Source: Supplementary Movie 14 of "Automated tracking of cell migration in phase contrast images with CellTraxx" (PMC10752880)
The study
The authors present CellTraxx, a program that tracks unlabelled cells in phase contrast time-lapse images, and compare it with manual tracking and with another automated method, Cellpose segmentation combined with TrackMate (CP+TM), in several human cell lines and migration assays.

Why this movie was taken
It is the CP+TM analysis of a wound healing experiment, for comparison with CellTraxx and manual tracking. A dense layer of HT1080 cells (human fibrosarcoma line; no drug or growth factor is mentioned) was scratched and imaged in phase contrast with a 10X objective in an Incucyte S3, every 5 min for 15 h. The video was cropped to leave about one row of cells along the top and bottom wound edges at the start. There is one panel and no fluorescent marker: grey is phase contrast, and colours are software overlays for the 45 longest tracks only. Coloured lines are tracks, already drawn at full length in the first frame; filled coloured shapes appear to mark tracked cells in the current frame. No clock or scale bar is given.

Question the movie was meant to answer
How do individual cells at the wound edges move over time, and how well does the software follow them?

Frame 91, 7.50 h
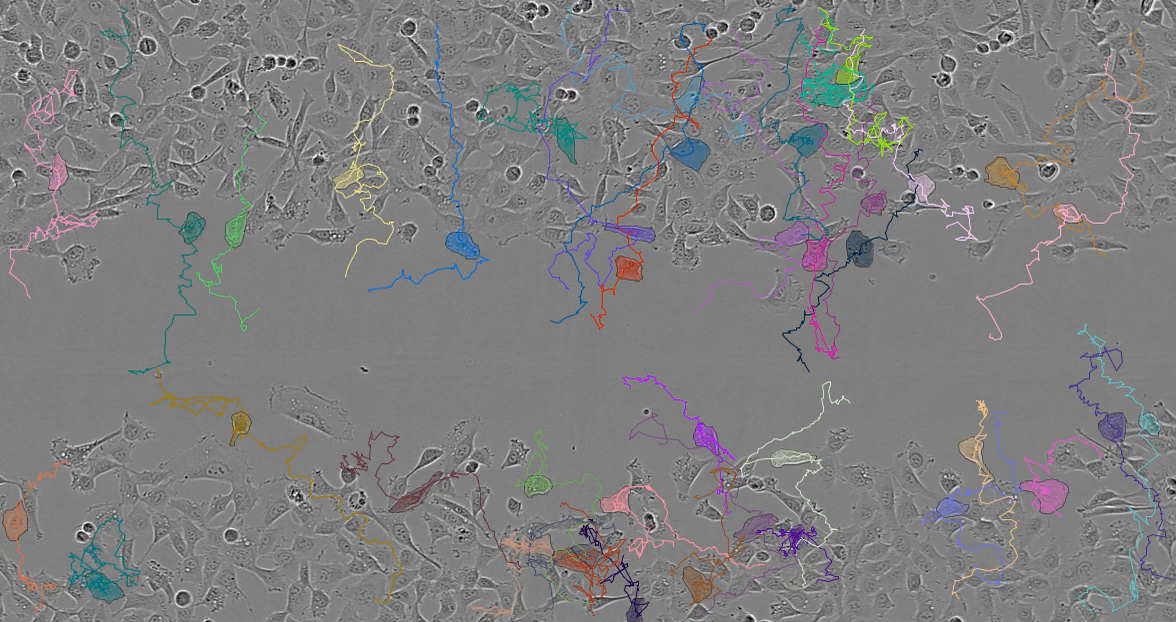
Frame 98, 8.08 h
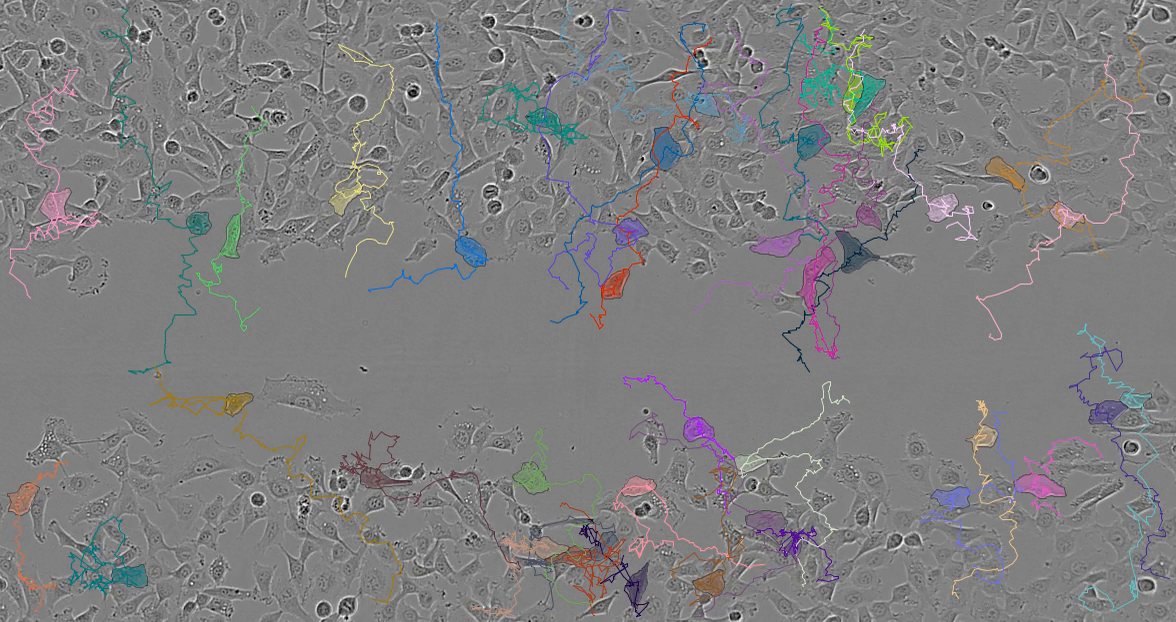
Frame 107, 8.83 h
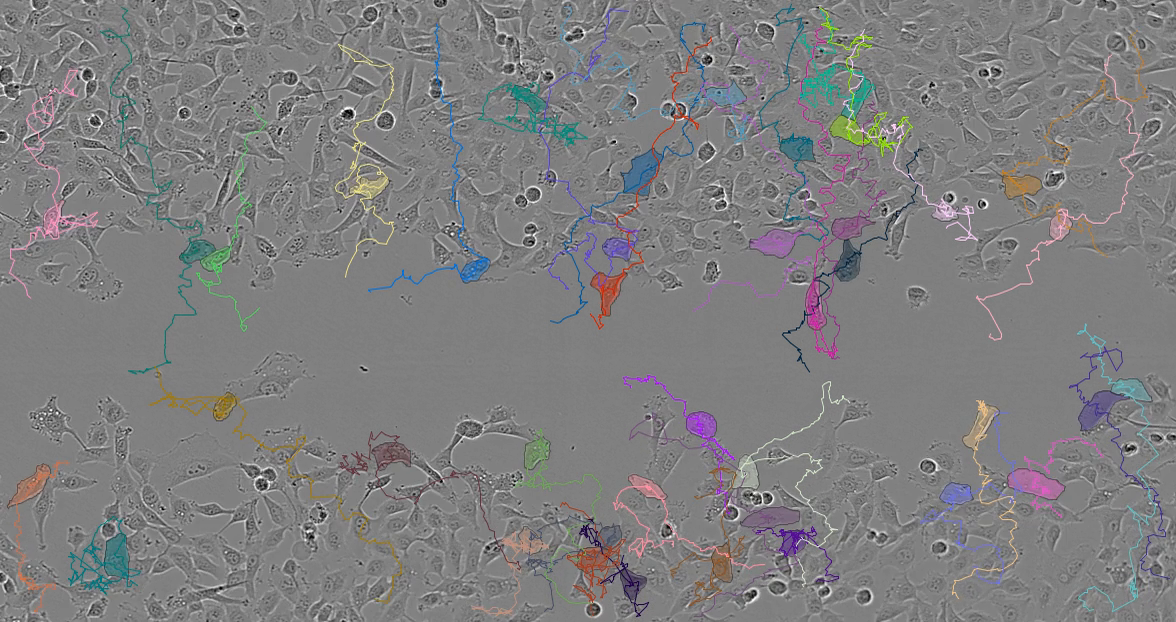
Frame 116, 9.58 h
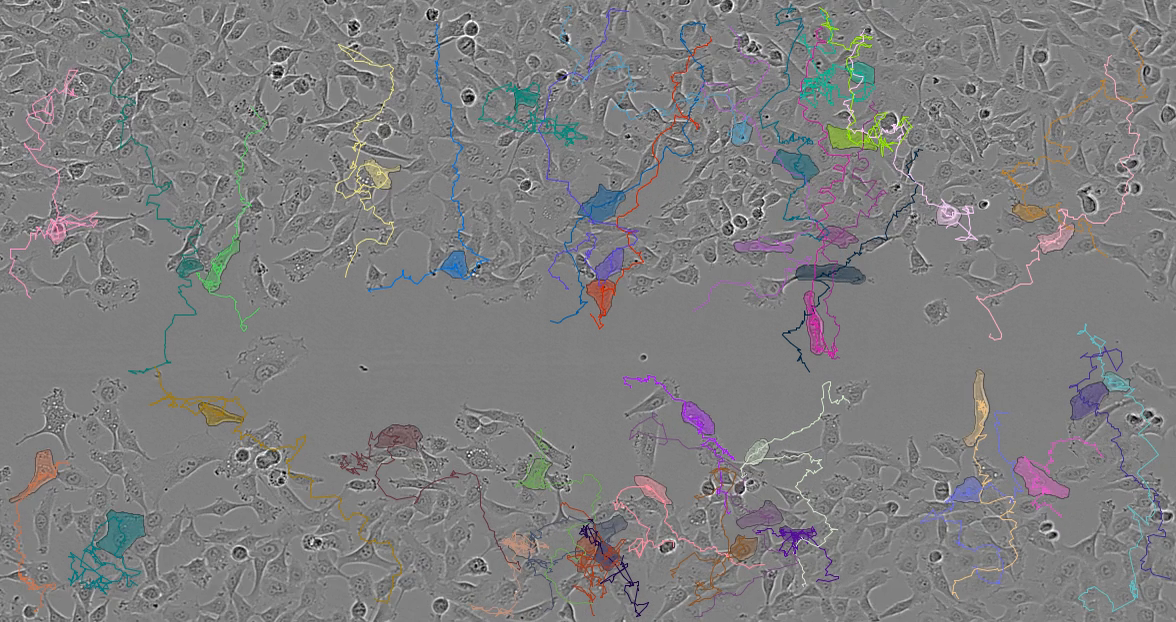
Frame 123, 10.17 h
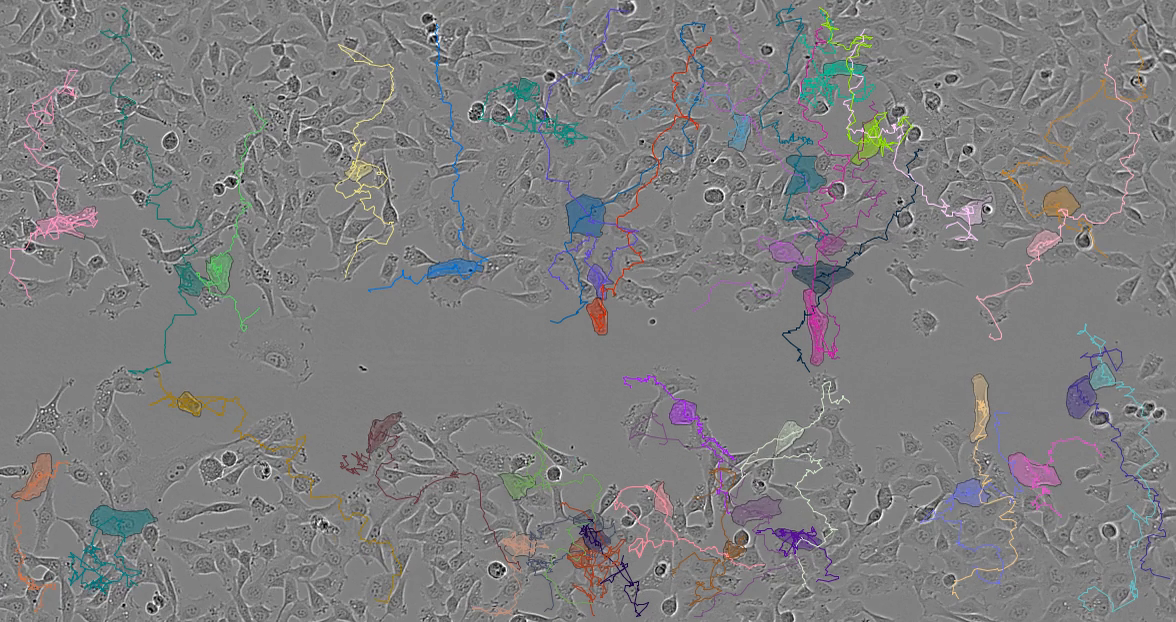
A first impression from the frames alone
A bright, rounded, sometimes two-lobed cell appears to stay round for about five hours while moving inward with the front. Seen in frames: nearly every sampled close-up from 7.25 to 12.42 h shows one bright rounded body that drifts smoothly inward and toward the right edge. It is oval from about 8.5 to 9.4 h and two-lobed near 9.8 h. It covers a distance comparable to the advance of the margin around it. Other front cells in this movie round, divide and begin flattening within roughly an hour, so this one does not fit the 'round means mitosis' reading used in the notes. Inference: it could be a mitotically arrested cell, a dying cell carried by its neighbours, or a live rounded cell moving in an amoeboid, blebbing way. HT1080 cells are known from other work to be able to switch between mesenchymal and rounded migration. The samples are up to about half an hour apart, so a relay of different round cells is also possible.

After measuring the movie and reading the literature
A balled-up cell travels with the wound front
One cancer cell in one recording stayed balled up for at least 3.7 hours without dividing, kept changing shape, and ended up moving inward about as far as the broad flat cell it overlaps, so it may have been partly carried, but whether it was carried, pushed or crawling was not tested.

What cannot be tested comes first: there is no DNA, viability, membrane or height information, so whether this body is alive, a single cell, and on top of its neighbour is inferred. Everything below concerns one body in one recording.

Seen: a dense rounded body is detected in 45 of 45 frames from 89 to 133 (3.7 h) and is also visible in Movie 13, another rendering of the same recording. In that span there is no division and no handover to another cell. It is oval, then pear-shaped with a trailing neck, then two-lobed; one round body elsewhere, measured the same way, barely changes shape.

Probable: it began when a spread cell rounded up at 79-83 beside an older small round body, and ended by flattening at 155-156 after a crowded contact. With both links it was round about 5.9 h.

Movement: over frames 95-131 the nucleus of the large flat cell it overlaps moved about 66 px inward and the body 69 (nucleus read by eye). That suggests carriage, but the measurements against it matter. Interval by interval the match fails: 8 against 21 px in frames 95-107, then 59 against 36 in 107-124. Sideways the body shifted about 63 um relative to the nucleus. The whole front advanced about 60 px, so an equal net distance is not specific. The fastest step, 6.4 um/min, coincides with a shift of the flat cell, so it does not prove self-propulsion either. Carriage, pushing and crawling probably all remain open; I put partial carriage at about 45%.

Mitotic arrest is unlikely given the outline and the absence of a plate that is visible in a neighbour at 148-150. Death is unlikely if the respreading is real. A two-cell body is possible: the body is larger than the older round one it met.

Several other round bodies in this movie last about three hours or more by automatic links, some apparently undispersed daughters, so duration alone is not remarkable. I found no comparable ride in 0 of 2 independent movies, looking only at the longest tracks.

The paper's text and Fig 7 do not discuss this; the Supplementary Figures were searched as text, not viewed. The nearest opened paper, PMC10778383, reports 0-5% spontaneously blebbing HT1080 cells. What is new is only the long follow-up of one such body at a wound edge. A test: mosaic membrane and DNA labels with confocal height.

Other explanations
1. Self-propelled rounded (amoeboid-like) movement as main cause, about 20%. For: pear shape with trailing neck; body gained about 23 px inward on the nucleus in 107-124; 63 um sideways shift. Against: median speed 0.94 um/min is ordinary (paper mean 0.91-1.08); the fastest burst coincides with movement of the flat cell, whose nucleus is hidden at 108-109 and reappears about 23 px to the right by 111-114. Blebbing itself is not resolved.
2. Pushing or dragging by neighbours, about 15%: incoming spread cells occupy the vacated area.
3. Dying or dead cell carried along, about 12%. For: dense, sometimes granular. Against: reshaping and probable respreading; no fragmentation seen.
4. Mitotic arrest, about 8%. For: cell-sized (median about 366 px against 323 px for short-lived round bodies). Against: irregular outline, no plate seen; a neighbour's plate and division are visible at 148-150. A DNA label would be needed to exclude it.
Separately and compatible with all: a two-cell body, about 25%. The older round body becomes a wedge that shrinks against ours at 83-92; the later body is larger than that older one (about 366 against 205 px); two lobes recur. Halos can give ring patterns.
Relay of different cells: not seen in 89-133 (45 of 45 frames); possible at 83-89 and 134-155.

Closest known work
Nearest paper opened: PMC10778383 (passages). Untreated HT1080 on glass contain 0-5% spontaneously blebbing cells; induced blebbing is reversible. Same: a live rounded/blebbing minority in 2D HT1080. Differs and left as new: one such body followed for hours at a wound edge, overlapping a flat neighbour.
Abstracts only, not opened: PMC10165398, interphase cells round after partial adhesion loss; same non-mitotic rounding, different setting. PMC5505699, mitosis-driven entosis in epithelial lines; relevant only to the two-cell rival. PMC7253430, induced mesenchymal-amoeboid transition of HT1080 in 3D collagen; says the amoeboid phenotype fully manifests only in 3D. PMC6342997, cancer cells migrating on fibroblast protrusions; same use of cells as substrate, different cells and 3D.
Searches covered open PMC titles and abstracts only.

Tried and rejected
Equal-scale registration of Movie 13 failed; it is compressed 0.684 vertically and then aligned. A small link radius lost the body at frame 108; a wider one recovered it. The 107-109 jump as proof of self-propulsion: withdrawn, because the flat cell also shifted. My first draft's claim that inward travel is 'largely accounted for by carriage': narrowed, because the intervals do not match. Persistent round bodies: strict links 11 of 1071 at 2 h or more and 3 at 3 h or more; looser links 26 and 9, some merging neighbours. The strict count misses this body, so neither is a frequency. Entosis, viability and mitotic arrest need labels and could not be tested.

